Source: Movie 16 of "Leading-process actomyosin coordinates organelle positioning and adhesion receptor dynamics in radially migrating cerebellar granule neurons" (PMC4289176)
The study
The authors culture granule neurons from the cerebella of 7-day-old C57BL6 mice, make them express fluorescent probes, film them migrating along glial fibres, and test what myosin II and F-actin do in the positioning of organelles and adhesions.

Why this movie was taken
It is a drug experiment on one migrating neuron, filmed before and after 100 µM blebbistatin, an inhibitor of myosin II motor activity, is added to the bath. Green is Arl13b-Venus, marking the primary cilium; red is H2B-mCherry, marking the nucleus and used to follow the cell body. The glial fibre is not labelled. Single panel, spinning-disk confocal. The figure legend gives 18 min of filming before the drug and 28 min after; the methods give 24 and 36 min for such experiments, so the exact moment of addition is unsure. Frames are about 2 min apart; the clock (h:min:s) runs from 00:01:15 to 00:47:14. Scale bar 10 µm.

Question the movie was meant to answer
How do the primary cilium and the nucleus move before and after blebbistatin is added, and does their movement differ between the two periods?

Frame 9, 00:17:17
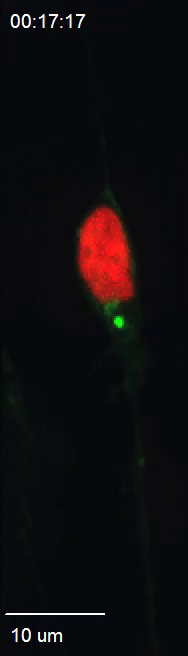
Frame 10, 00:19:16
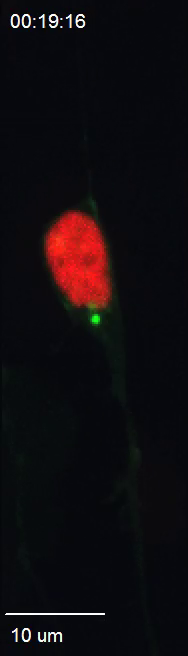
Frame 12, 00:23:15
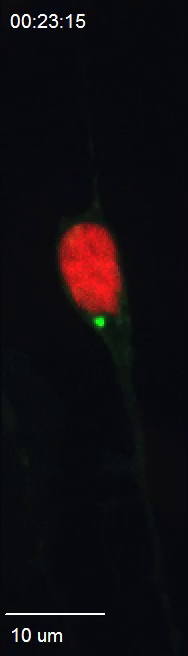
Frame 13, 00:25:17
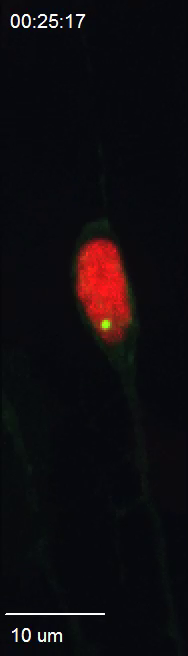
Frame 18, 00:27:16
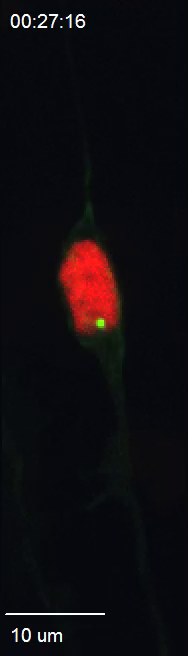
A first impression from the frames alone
The untreated nucleus overtakes its stalled cilium. Seen: at 23:15 the cilium sits just ahead of the nucleus. At 25:17 the nuclear front has passed it by 1-2 µm and the cilium spot overlaps the H2B-mCherry signal, while the cilium has barely moved. The title card places this before blebbistatin. Known: the usual two-step model has the centrosome leading and the nucleus pulled toward it, although motors can also act on the nucleus directly. Inference: pull aimed only at the cilium base could hardly carry the nucleus past it, so force probably also acts on the nucleus from further ahead or from behind. Cell rolling or a focus change could exaggerate the overlap.

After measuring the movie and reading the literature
Nucleus tip briefly slides past its cilium
In one migrating brain cell, just before a drug was added, the front tip of the nucleus moved about 1.5 micrometres past the cell's cilium while the cilium stayed put, a kind of overtaking already described in these neurons.

What is untested comes first: no depth data, motor inhibition or rear-actomyosin test exists in these files, so the force that moved the nucleus is unknown.

Granule neurons move in jumps: the centrosome, with its cilium, usually goes first and the nucleus follows. The first reader saw the nucleus pass the cilium just before blebbistatin.

One such event, in one cell, is in the pixels. At 23:15 the cilium sits 0.5-1.0 µm ahead of the nuclear front. Two minutes later the front is 0.9-1.9 µm ahead of the cilium, at three of three thresholds. The nuclear centroid moved 2.0 µm and the cilium 0.2 µm; background drift was near 0.1 µm, by a weak registration. The rear also advanced, although the nucleus lengthened too. The cilium spot kept its size. By 29:17, after the drug card, the order is restored.

Several measurements narrow the claim. Only a thin tongue passed; the nuclear centre stayed about 3.7 µm behind the cilium. In frames 1, 6 and 8 the tip was already slightly ahead. The yellow overlap may be a flattened stack. The moment precedes the card and fits 24 min before drug, but the Figure 6 legend says 18 min.

Two other movies label both structures. In Movie 17 the cilium lies at the nuclear flank, 1.9-5.6 µm behind the tip, in 12 of 12 untreated frames, but it starts there, so no passing was seen, and the nuclear centre remained behind it. In Movie 11 the cilium leads in 23 of 24 frames, with a marginal 0.5 µm crossing in the last. So leading is common, not constant, and a clear passing is seen once.

The mechanical inference is not shown. A deformable nucleus can slide a tongue past a cilium at its side while its centre is still pulled toward it. Motors spread over the nuclear envelope, or actomyosin at front or rear, would also do.

The paper passages read do not discuss overtaking. Figure 6A skips this moment but shows the jasplakinolide cell's cilium behind the tip before drug; Figure S1 has no nuclear label.

A 2013 review already describes transient overtaking of the centrosome by the nucleus in many neurons, cites granule cells, describes the return, and argues against simple dynein pulling. A later review adds motors at many points on the nucleus. The primary granule-cell paper could not be opened. Only the cilium marker is left as new: real, but ordinary.

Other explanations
1) Projection overlap or cell rolling. For: Methods give 10 µm, 13-section stacks, so the flat movie is probably a projection (inferred) and depth is lost. Against: nuclear front, centroid and rear all advance along the axis, which rolling about the long axis would not do. Adds to the yellow overlap; sole cause 10%. 2) Drug already present or bath disturbance at 25:17. For: Fig. 6 legend says 18 min, and Fig. 6C,D shade addition from 24 min; frame 13 is 24:02 after the first. Against: it precedes the card and follows a regular 2-min interval; Fig. 2 and S1 legends give 24 min before the drug. About 7%. Movie 17 shows the arrangement well before its drug. 3) Nuclear elongation without advance. For: length rises (major axis 93.6 to 102.2 px), so lengthening does contribute to the front's gain. Against: the rear also moved, 24.0 to 25.9 µm. Sole cause 3%. 4) Stage drift cannot change the relative position of two channels; under 1%, barring channel delay. 5) Source of extra force (rear or front actomyosin, nuclear motors): not separable here.

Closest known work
Nearest opened: PMC3728923, review: 'transient overtaking of the centrosome by a translocating nucleus has been observed in many types of migrating neurons (N-C inversion)'; it cites Umeshima 2007 for granule cells, Distel 2010 for zebrafish hindbrain and the authors' own work in mouse cortex, describes the centrosome's return to the front, and argues that dynein pulling cannot account for it. Same: cell type, event, return, inference. Differs: centrosome, not cilium marker. Left as new: only the cilium marker. PMC2000450 (Umeshima 2007) could not be opened. PMC7080992 (opened): centrosome moves around the nucleus; motors act at many points on the envelope; actomyosin adds force. PMC11310688 (opened): Nesprin-2, dynein and kinesin-1 in granule-cell nuclear migration. PMC9658458 (opened): cilium review; no overtaking in the passages found. PMC5331215 (opened): drebrin and two-stroke motility; no overtaking in the passages found.

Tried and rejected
Drift (about 1 px in y; relative measure unaffected). Threshold choice (3 of 3 agree in sign). Focus or saturation (spot unchanged). Duplicate frames (only the card repeats). Later nuclear retreat as a drug effect not pursued: background registration shifts the same way by about 18-20 px, so much of it may be drift. Movie 17 frame 13 (9.2 µm) discarded: two nuclei merged. The claim that passage alone proves force from ahead or behind is rejected: the nuclear centre never passed.

